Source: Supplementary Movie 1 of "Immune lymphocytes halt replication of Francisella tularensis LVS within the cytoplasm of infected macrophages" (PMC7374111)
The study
The authors infect cultured mouse bone marrow-derived macrophages (from C57BL/6J mice) with LVS, an attenuated live vaccine strain of Francisella tularensis, an intracellular bacterium. They use fixed and live imaging to follow bacteria and host cells over three days, with and without lymphocytes.

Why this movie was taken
It is part of the single-cell description of the later stages of infection; no added lymphocytes are mentioned for this movie. Macrophages were infected with GFP-LVS at 50 bacteria per macrophage. Green: GFP-LVS. Blue: Hoechst, nuclei of all macrophages. Pink/red: DRAQ7, a dye that cannot cross intact membranes and labels nuclei of dead or dying cells. Single merged panel, spinning-disk microscope, one image every 15 min for 24 h, between 24 and 48 h after infection; played at 10 frames/s. No clock is printed. Scale bar: 20 µm by the movie legend (unit misprinted), but 50 µm by the matching figure legend.

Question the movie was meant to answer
What happens to the bacteria and to individual macrophages during the second day of infection, and how are the two related in time and place?

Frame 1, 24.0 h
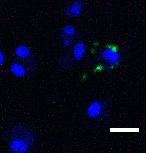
Mouse macrophages are serving here as both the home of GFP-LVS and the defence against it. From other work, *Francisella* is taken up by phagocytosis, blocks the killing phagosome, escapes into the cytosol within hours and multiplies there. Cytosolic bacteria that break open can expose DNA to the AIM2 inflammasome and trigger lytic death, but this is best shown for *F. novicida*; LVS activates AIM2 only weakly, and death of LVS-infected mouse macrophages did not depend on it in one study (PMC10230036). The movie follows bacterial load by GFP and loss of membrane integrity by DRAQ7, so it can ask whether death comes to the cells that carry bacteria, and when.

At 24 h the infection is very uneven. Of roughly nine macrophages, marked by Hoechst, only one clearly has bacteria, in a bright cluster against its nucleus and several smaller groups nearby. Most others show no detectable GFP despite 50 bacteria per cell, probably because LVS enters inefficiently, though a few dim bacteria could be missed. The patches around that nucleus suggest cytosolic growth still at modest density, but without a membrane marker the outlying groups could belong to a neighbour. No nucleus has taken up DRAQ7, so even the infected cell still has an intact membrane. Nuclei about half the bar long fit a 20 µm bar better than 50 µm.

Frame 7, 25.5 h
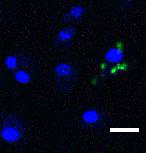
The infected macrophage is alive and still rearranging its contents, carrying GFP-LVS with it rather than releasing it. The bacterial clusters change position around its nucleus between successive 15-minute images, and by 25.5 h the brightest group lies on the opposite side of the nucleus from where it began. *Francisella* is not known to move by actin tails, so host cytoplasmic flow and changes in cell shape probably move the clusters, though shifts in focus could brighten or dim individual groups.

The nearest uninfected neighbour crawls away, about 17 µm if the bar is 20 µm, while the bacteria stay around the infected nucleus. This makes it more likely that most of the outlying groups belong to that one cell; the farthest dim group remains uncertain.

GFP fluctuates without a clear net rise, so growth cannot be established over 1.5 h. The other macrophages remain mobile, with no visible GFP gain, and no nucleus takes up DRAQ7: there is neither evident spread nor membrane failure yet.

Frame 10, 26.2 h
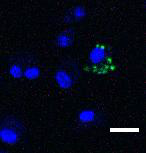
The infected macrophage is still migrating and carries its GFP-LVS along, so this bacterial load has not immobilised it. Its nucleus moves about 12 µm (if the bar is 20 µm), more than half of that in the first 15 minutes. Other nuclei move in different directions, so this is crawling rather than stage drift. Because most bacterial groups follow the nucleus, they very probably sit inside this cell. A dim group lagging behind at 26.0 h is gone by 26.2 h, either pulled in with the rear of the cell or out of focus.

By 26.2 h the bacteria form a cup of many fine spots beside the nucleus instead of a few clumps. This appears within one 15-minute interval, too fast for *Francisella* division, so clumps probably spread through the cytoplasm or more bacteria came into the focal plane.

A GFP-negative macrophage nucleus appears nearby only at 26.0 h, probably a passing cell. No nucleus takes up DRAQ7, and no neighbour clearly gains bacteria.

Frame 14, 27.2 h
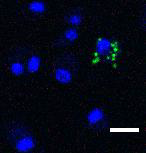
The infected macrophage keeps crawling and remodelling its shape with GFP-LVS on board. Its nucleus advances until 27.0 h, then turns back and sideways by about 6 µm in the last 15 minutes (20 µm bar). The bacteria form an arc around the nucleus, string out over roughly 30 µm by 26.8 h, mostly trailing, then gather close to it at 27.0 h. The cell body probably stretched and then pulled in its rear, dragging cytoplasm and bacteria with it, although its edge is unlabelled.

The fine spots give way to clumps and then return, which supports the earlier reading that the cup reflected redistribution or focus rather than division. GFP shows no clear net gain.

A very faint GFP spot away from the cell at 26.5 and 26.8 h is gone at 27.0 h; it could be a thin trailing process or a few shed bacteria, now out of focus.

Neighbours also crawl, and one enters the field, but none visibly gains GFP. No nucleus takes up DRAQ7, so the infected cell still has an intact membrane.

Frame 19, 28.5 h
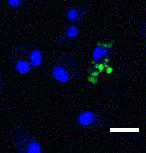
The infected macrophage has largely stopped travelling but keeps reshaping around its GFP-LVS. Its nucleus stays within roughly 5 µm (20 µm bar), while the bacteria form a curved row at 27.5 h, separate into clumps at 27.8 h and gather mainly on one side of the nucleus by 28.0 h. A smaller group on the other side reaches about 13 µm from the nucleus at 28.2 h, and by 28.5 h a row of bacteria lies close against that side. The cell is probably extending and retracting processes, with cytoplasmic flow carrying bacteria into and out of them.

Bacterial clusters look larger and brighter at 28.0 and 28.5 h than at 27.2 h, but smaller again at 28.2 h. Slow replication may be contributing, yet packing and focus could explain the fluctuation, so growth is still not established.

Neighbours wander, one reversing course, without visibly gaining GFP. No nucleus takes up DRAQ7, so there is still no sign of lytic death or of spread.

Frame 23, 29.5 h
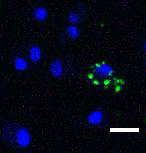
The infected macrophage is crawling again, with its GFP-LVS spreading around the nucleus and probably now more numerous. The nucleus covers about 22 µm of path but ends only 12 µm away (20 µm bar), with its fastest steps in the first 15 minutes and in a sideways reversal between 29.0 and 29.2 h. The bacteria remain largely to one side at 28.8 h, fan out at 29.0 h and flank the nucleus by 29.2 h. By 29.5 h they form an incomplete ring of separate clumps, one group about 14 µm from the nucleus. The cell has probably rounded or spread more evenly, and cytoplasmic flow has distributed the bacteria.

Summed GFP, which jumped at 28.5 h, now stays about 1.6 times its 24–27 h level in every image, through several changes of shape and with Hoechst elsewhere no brighter. Slow replication is the likeliest reason, although a flatter cell would also bring more bacteria into the focal plane.

Faint GFP specks far from this cell at 29.2 and 29.5 h do not persist in place. They may be free bacteria drifting through focus, but no release is visible.

A GFP-negative macrophage enters quickly, while its neighbours gain no clear GFP. DRAQ7 shows only noise-level flecks over the infected nucleus, so membrane failure is still not evident.

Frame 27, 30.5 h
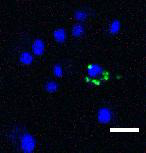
The infected macrophage is drawing in around its GFP-LVS and has almost stopped travelling, while an uninfected neighbour very probably divides. The infected nucleus moves about 5 µm (20 µm bar) in the first 15 minutes, then hardly at all. The bacteria span about 25 µm until 29.8 h but roughly 15 µm by 30.2 h, as an arc close to the nucleus. The cell probably retracted a process. Summed GFP falls by about a quarter in the single step to 30.0 h and then stays lower; bacteria leaving the focal plane would explain this better than sudden killing, and it shows how far focus limits any reading of growth.

A dim group stays about 16 µm from the nucleus from 30.0 to 30.5 h, close to where the extended row ended at 29.8 h. These bacteria may sit in a thin trailing process or have been left behind; unlike earlier specks, they persist in place.

The GFP-negative neighbour's nucleus splits into two faint patches at 29.8 h. One nucleus of about 60% of the original area is visible from 30.0 h and a second, equally small one appears beside it at 30.5 h, with no cell crossing the field to supply it. This fits mitosis, with one daughter briefly out of focus. A further macrophage appears at 30.2 h. No neighbour clearly gains GFP and no nucleus takes up DRAQ7.

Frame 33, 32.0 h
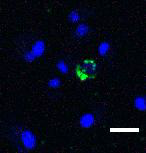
The infected macrophage passes from active crawling into a state in which its nucleus almost loses its Hoechst signal. Until 31.5 h it stretches and carries GFP-LVS in its extensions, one group lying about 10 µm from the nucleus (20 µm bar). The nucleus then dims within 15 minutes, and by 32.0 h only a trace remains inside a compact bacterial ring about 14 µm wide.

Neighbouring nuclei stay bright, so this is not a general loss of focus. The cell has probably rounded up, lifting its nucleus out of the focal plane, or its chromatin has begun to change before death. DRAQ7 shows no clear nuclear signal, so membrane failure is not established.

GFP looks denser on one side of the ring, but compaction could explain this as well as growth. A GFP-negative macrophage apparently crawls up to the bacteria at 31.0 h and moves away without visible GFP, so this close encounter left no detectable transfer.

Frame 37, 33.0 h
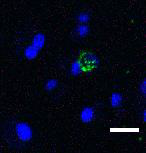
The infected macrophage stays compact and nearly stationary, holding GFP-LVS in a region about 14 µm wide (20 µm bar) that shifts only about 6 µm in an hour. The bacteria change from two main clumps at 32.2–32.5 h to several larger ones at 32.8 h, then to many fine spots at 33.0 h, so the cell's contents are still moving or its height is changing. GFP dips and recovers, without clear growth.

Its nucleus remains very dim, but a weak, rounded Hoechst area reappears beside and under the bacteria at 33.0 h. This favours a rounded cell with its nucleus partly out of focus over nuclear loss, although altered chromatin remains possible. DRAQ7 gives only noise-level flecks around it, so membrane failure is still not evident.

One neighbour passes close by at 32.2 h and crawls more than 30 µm away without visible GFP. Another approaches after 32.5 h and touches the bacterial region by 33.0 h, perhaps probing or starting to engulf the rounded cell; no transfer is visible.

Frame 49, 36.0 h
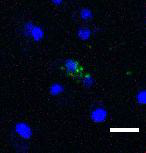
The infected macrophage and its neighbour have stayed pressed together for about two hours, and the compact store of GFP-LVS then spreads over both, possibly with bacteria passing between the cells. Until 35.0 h the bacteria shift as a dense group around the dim nucleus, while the neighbour's brighter nucleus stays beside them. By 35.5 h that group has gone, leaving weak GFP over the neighbour's nucleus and patches toward the dim one; at 35.8 h some lies on the neighbour's far side. By 36.0 h bacteria surround the neighbour's nucleus and extend about 19 µm (20 µm bar) to a clump against the dim one. Neither nucleus moves more than about 7 µm per image here, and an exchange would need simultaneous jumps of about 9 and 12 µm, so the two were probably not mixed up.

The neighbour may have engulfed bacteria or nibbled infected cytoplasm; trogocytosis transfers *Francisella* between live macrophages in other work (PMC4786427). Alternatively, the infected cell re-spread over or under its neighbour. Without a membrane marker, transfer is not proven.

GFP is weaker than at 33.0 h, but it also fell to a third at 34.2 h and recovered in the next image, and Hoechst dims across the field at 35.2 and 35.8 h, so much of this is probably focus rather than killing. No nucleus clearly takes up DRAQ7; a few specks near the bacteria are too small to show lytic death.

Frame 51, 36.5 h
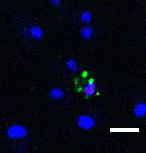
A bacteria-laden macrophage is apparently losing its membrane barrier, the first credible sign of death in this movie. The lower nucleus of the touching pair is dim and DRAQ7-negative at 36.2 h, but by 36.5 h it carries mottled DRAQ7, while brighter Hoechst nuclei nearby show none. The dye has probably begun to enter, though one partial signal needs to persist. Pyroptosis fits, but DRAQ7 cannot separate it from other lytic death.

GFP-LVS surrounds the upper nucleus until 36.2 h, then lies around the DRAQ7-positive one, in bright, rounded clumps up to about 4 µm wide (20 µm bar). These may be bacteria packed in blebs or fragments; as Hoechst brightens too, the cell probably came into focus, so the GFP gain need not mean growth.

The upper macrophage stays DRAQ7-negative and loses its visible GFP, which weakens my earlier suggestion of transfer: the bacteria more likely belonged to the dying cell and overlapped its neighbour. Their retained GFP shows that they have not dispersed, not that they are viable.

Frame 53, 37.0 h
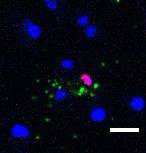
The infected macrophage has died by membrane failure and is now releasing its GFP-LVS. DRAQ7 in its nucleus strengthens from mottled at 36.5 h to nearly uniform at 37.0 h, confirming the earlier partial signal, and the nucleus looks smaller at 36.8 h, so its chromatin has probably condensed. Pyroptosis remains plausible, but the death pathway is not identified.

Dispersal follows dye entry. At 36.8 h most bacteria still lie in large, bright masses beside the DRAQ7-positive nucleus, probably held in the corpse or its fragments. Within the next 15 minutes the masses shrink and many small GFP spots appear, a few over 50 µm away (20 µm bar). Such spread is too sudden for growth and fits bacteria or fragments carried by fluid.

About ten spots gather around the next macrophage, whose nucleus shifts about 3 µm toward the corpse. It may be engulfing released bacteria, but they could merely lie on it. Its faint DRAQ7 flecks are near noise; other nuclei remain DRAQ7-negative.

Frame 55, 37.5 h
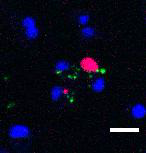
The dead macrophage's membrane no longer keeps dye out, and living macrophages are gathering around its remains. DRAQ7 now fills the nucleus intensely, hiding its Hoechst signal, and the nucleus widens to about 12 by 10 µm (20 µm bar). Chromatin is probably loosening, although saturated dye or flattening could enlarge it; the condensation I suggested earlier did not last.

The macrophage below crawls about 20 µm toward the corpse, while the corpse nucleus itself shifts roughly 10 µm, mostly after 37.2 h. Neighbours may be tugging on it, or it has detached and drifted. In other work, ATP from lysed cells attracts phagocytes, but one approach could be chance.

The GFP-LVS spots around the left macrophage disperse, which weakens my suggestion that it engulfed them. Fewer bacteria remain, clustered near the corpse and between the neighbours; uptake is unproven. A DRAQ7-positive fragment about 3 µm wide stays beside the left macrophage, perhaps captured DNA debris. All neighbouring nuclei exclude DRAQ7.

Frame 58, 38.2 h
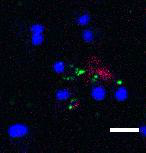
The dead macrophage's nucleus is coming apart while living neighbours close in on the remains and probably begin to collect GFP-LVS. Its DRAQ7-positive DNA is compact at 37.5 h, frays at 37.8 h and by 38.2 h is a faint, irregular cloud about 19 µm across (20 µm bar). Nearby nuclei stay bright, so focus loss is unlikely. This supports my earlier reading of loosening chromatin, probably unravelling and perhaps being digested by nucleases or pulled apart by neighbours. The separate DRAQ7 fragment fades too, fitting DNA debris.

A macrophage on the far side from most of the bacteria crawls roughly 18 µm to the corpse, mostly between 37.8 and 38.0 h, then stops. As it arrives, a GFP clump leaves the corpse and moves about 11 µm over two images to lie beside its nucleus. This is the best sign yet of capture by a neighbour, although without a membrane marker it could be bound or drifting. Other bacteria remain between corpse and neighbours, whose nuclei exclude DRAQ7.

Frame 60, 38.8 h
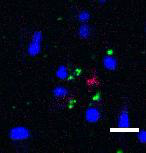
Living macrophages are now carrying GFP-LVS away from the corpse, so one cell's death is probably seeding several new hosts. The macrophage that collected a clump at 38.0–38.2 h barely moves until 38.5 h, then its nucleus apparently travels about 22 µm in 15 minutes (20 µm bar). A clump ends just ahead of the nucleus, which supports the capture suggested earlier: the clump is probably inside or firmly attached. One caution is that a GFP-negative macrophage arrives from below in the same interval and ends about 18 µm from the carrier's old place, so the identity of the fast mover across this gap is likely rather than certain.

The lower macrophage retreats about 12 µm by 38.5 h and a little further afterwards. Bacteria string out from the corpse toward it, then gather off the corpse by 38.8 h, probably pulled by a process still gripping them. Beside the upper left macrophage, a ring of spots condenses into two clumps, which fits bacteria being gathered or engulfed.

The DRAQ7-positive DNA shrinks to roughly 9 µm, through digestion, removal or focus. The carriers' nuclei exclude DRAQ7, so they remain alive; whether the bacteria are viable or will grow there is unknown.

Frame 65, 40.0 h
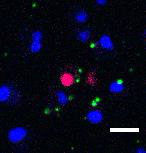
A second macrophage now dies, and it is the neighbour that lay pressed against the first host from 33 h until about the time that host lost its membrane barrier. Its nucleus can be followed through every image: weak GFP covered it at 35.5–36.2 h, it then stayed beside the corpse as the upper left cell among gathered GFP-LVS, and it is bright and DRAQ7-negative until 39.2 h. It fades to a weak mix of Hoechst and DRAQ7 at 39.5 h and is filled with DRAQ7 by 39.8 h, staying rounded and about 9 µm wide (20 µm bar). Membrane failure thus comes about three hours after dye entered the first cell.

The nearby bacteria shrink to small groups beforehand, so a large visible load was not needed here. Bacteria taken from the living host or the corpse may have triggered a lytic pathway; corpse products or an older, undetected infection are alternatives, and uptake itself remains unproven.

On the far side, two DRAQ7-negative macrophages each hold a clump by 39.2 h, and both clumps largely follow their moving cells. One is probably the earlier carrier; the other came from below, its clump's origin unclear. The adjacent lower left macrophage, probably the dead cell's sister from the division near 30 h, survives amid scattered bacteria, so contact need not kill within this time.

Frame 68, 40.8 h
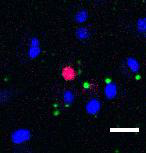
Living macrophages are holding and repositioning the GFP-LVS taken from the first corpse, and no further cell loses its membrane barrier. The upper right carrier's nucleus travels about 23 µm in 15 minutes (20 µm bar) with its clump trailing, then slows while the clump passes it and ends on the other side. Such close following, then movement around the nucleus, makes internal carriage very likely. The right carrier's clump also stays against its nucleus.

Between corpse and lower macrophage, two clumps become one compact body by 40.2 h and end beside the fading DRAQ7-positive DNA. The DNA shifts toward this macrophage by 40.5 h, which then advances about 6 µm. It is probably gripping and clearing the remains.

These clumps stay compact, unlike the spread bacteria in the first host, perhaps because phagosomes or debris enclose them; growth is not evident. The second corpse's nucleus remains round an hour after dye entry, so its DNA has not unravelled as the first's had.

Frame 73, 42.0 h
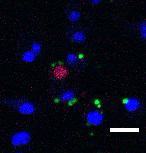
Living macrophages are pulling the remaining GFP-LVS off the first corpse and sharing it out, while the second corpse still keeps a compact nucleus. The lower macrophage advances about 8 µm (20 µm bar) by 41.0 h, then retreats. Its clump follows after a delay, stretching and splitting into two unequal parts, while the last DRAQ7-stained DNA fades. The macrophage is probably hauling bacteria in through a process, though enclosure is not visible.

The right carrier crawls over 20 µm by 41.2 h with its clump alongside. The upper right carrier swings back toward the second corpse; its nucleus shuttles repeatedly, once about 17 µm from its clump, so its cell body is probably long and flexible.

The lower left macrophage survives with more GFP beside its nucleus, through gathering, focus or growth. All these hosts still exclude DRAQ7. In the second corpse, DRAQ7 dims by about a third and looks grainy, yet the nucleus stays round at 8–9 µm. Its DNA has therefore not unravelled; slow DNA loss, dye bleaching or focus could dim it.

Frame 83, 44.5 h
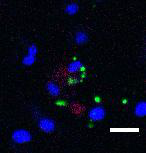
The second corpse's nucleus now unravels, and living macrophages on either side probably help to clear it and its GFP-LVS. Its DRAQ7-stained DNA stays round until 43.2 h, breaks up by 43.8 h and is a faint cloud by 44.0 h, about four hours after dye entry, against little over one in the first corpse. The lower left macrophage advances about 10 µm (20 µm bar) over the same interval, reaches the DNA at 44.0 h, then backs off with bacteria. Bacteria on the corpse's rim disappear, and by 44.5 h several spots and a grainy patch flank the upper right carrier, fitting pickup. GFP in the field more than doubles between 43.5 and 44.5 h after a dip, too fast for division, so bacteria regathering or returning to focus explain it better than growth.

An irregular DRAQ7 patch persists from 42.5 h beside the lower macrophage. No nearby nucleus vanishes, so it is probably first-corpse DNA back in focus or gathered up, not a third death.

The carriers exclude DRAQ7 and mostly keep compact clumps, the right one's now about 12 µm from its nucleus.

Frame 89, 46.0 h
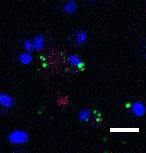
Living macrophages are now carrying GFP-LVS away from the corpses. The lower left macrophage crawls about 33 µm (20 µm bar) around the second corpse's DNA to join two GFP-negative cells, fastest after 45.5 h. Its bacteria follow about 30 µm, so they are very probably inside or firmly attached, and its earlier pickup now looks secure. One dim group drops behind and fades. The second corpse's DRAQ7 cloud shifts some 16 µm the same way after 45.0 h and thins, probably pulled and digested by the cells flanking it.

In the upper right carrier, scattered spots give way to one large clump, fitting consolidation, although focus could contribute.

The lower macrophage changes most at the end: its nucleus moves about 8 µm between 45.8 and 46.0 h and looks smaller and dimmer, with several bacterial spots beside it. It may be rounding up or beginning to die; the second cell's nucleus faded before dye entry. But it still shows no clear DRAQ7. Growth remains unproven.

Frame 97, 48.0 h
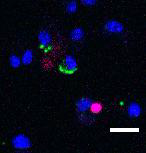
A third macrophage dies, while survivors keep collecting corpses and GFP-LVS. The lower macrophage's nucleus is large and bright again at 46.2 h, with a GFP speck over it, so it was not yet dying at 46.0 h. A more compact nucleus with such a speck, very probably the same cell, is about 25 µm (20 µm bar) from the main bacterial group by 46.8 h, then turns and crosses toward the right carrier. It is DRAQ7-negative at 47.2 h and filled by 47.8 h, about 7 µm wide, with a GFP speck on its rim. A larger, GFP-negative nucleus appears nearby at 46.5 h, but the speck favours the compact one as the carrier. The group left behind shifts toward the newcomer and dwindles, perhaps through uptake.

The first corpse's DNA travels about 27 µm to the second's by 47.2 h, probably hauled by living cells. In the upper right carrier, the clump opens into a crescent around its DRAQ7-negative nucleus, resembling the first host. GFP there rises about 1.6-fold in the last 15 minutes and only regains its 44.5 h level, so redistribution or focus is likelier than growth. The upper left bacteria stay with one of three nuclei that separate, the one nearest the carrier's last place at each step, so it is probably still the same cell.

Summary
Macrophages here are both host and scavenger for GFP-LVS. At 24 h, one of about nine clearly carries bacteria. It crawls and redistributes them around its nucleus, and its GFP rises about 1.6-fold to a plateau at 28.5–29.8 h before fluctuating with focus, so slow growth is likely and infection alone does not quickly disable the cell. An uninfected neighbour very probably divides near 30 h. From about 31.8 h the infected cell is compact and nearly still, with a dim nucleus, and from 33 h one of the two small daughters presses against it. DRAQ7 enters the host at 36.5 h, and bacteria disperse at 36.8–37.0 h, after the membrane barrier fails. Neighbours then converge on the corpse, and its DNA unravels by 38.2 h. From 38.0–38.8 h, living cells carry clumps away.

The neighbour that had pressed against the host takes up DRAQ7 at 39.5–39.8 h, and a third cell, very probably one that had been collecting bacteria, by 47.8 h. Other carriers survive to 48 h, one with bacteria in a crescent around its nucleus. Death thus opens one niche, and scavenging probably turns it into several smaller ones. DRAQ7 does not identify the death pathway, and GFP does not prove viability.

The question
The movie answers this partly. The first host shows the sequence best: bacteria inside a living cell (24.0, 29.5 h), dye entry with bacteria still clustered (36.5 h), dispersal (37.0 h), then clumps moving with DRAQ7-negative neighbours (38.8–40.0 h). Bulk release therefore follows membrane failure, and the clearest transfer occurs at the corpse; transfer between living cells at 35.5–36.2 h is possible but unproven. Supplementary Movie 2 shows the same order in another cell: GFP in the field rises about threefold over 12 h, the host contracts, DRAQ7 enters and bacteria scatter.

Whether bacteria cause death is less clear. The second and third dying cells had little visible GFP, while several carriers lived for hours. Bacterial viability and true internalisation are not shown, and growth in the new carriers is not: there is no membrane marker, focus varies, and the late crescent only regains an earlier GFP level. Only one primary host was followed.

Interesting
1. The first host stayed compact, with a dim nucleus, for over four hours before DRAQ7 entry, and its nucleus can be followed separately from its neighbour's throughout. This could be a commitment stage before lysis or reversible rounding; the host in Supplementary Movie 2 also contracts before clear dye entry, for nearly two hours. Three-dimensional imaging with membrane and caspase-1 or ASC reporters, plus AIM2-deficient cells, would test it; in other work, death of LVS-infected mouse macrophages did not need AIM2 (PMC10230036).

2. The first corpse's DNA unravelled within about two hours of dye entry; the second's stayed round for nearly four. The difference is clear, its cause unknown: death mode, nucleases or pulling by neighbours. Compare DNase inhibition, caspase inhibition and isolated corpses.

3. Two neighbours of the first host were probably sisters, yet had opposite fates. The one pressed against it for over three hours, with GFP over its nucleus late on, died about three hours after the host's dye entry; the other collected bacteria after the lysis and was still DRAQ7-negative at 48 h. Early transfer from the living host, or greater exposure to the corpse, could explain this, but one pair proves nothing. Many such pairs, with a membrane marker and a bacterial viability reporter, would test it.

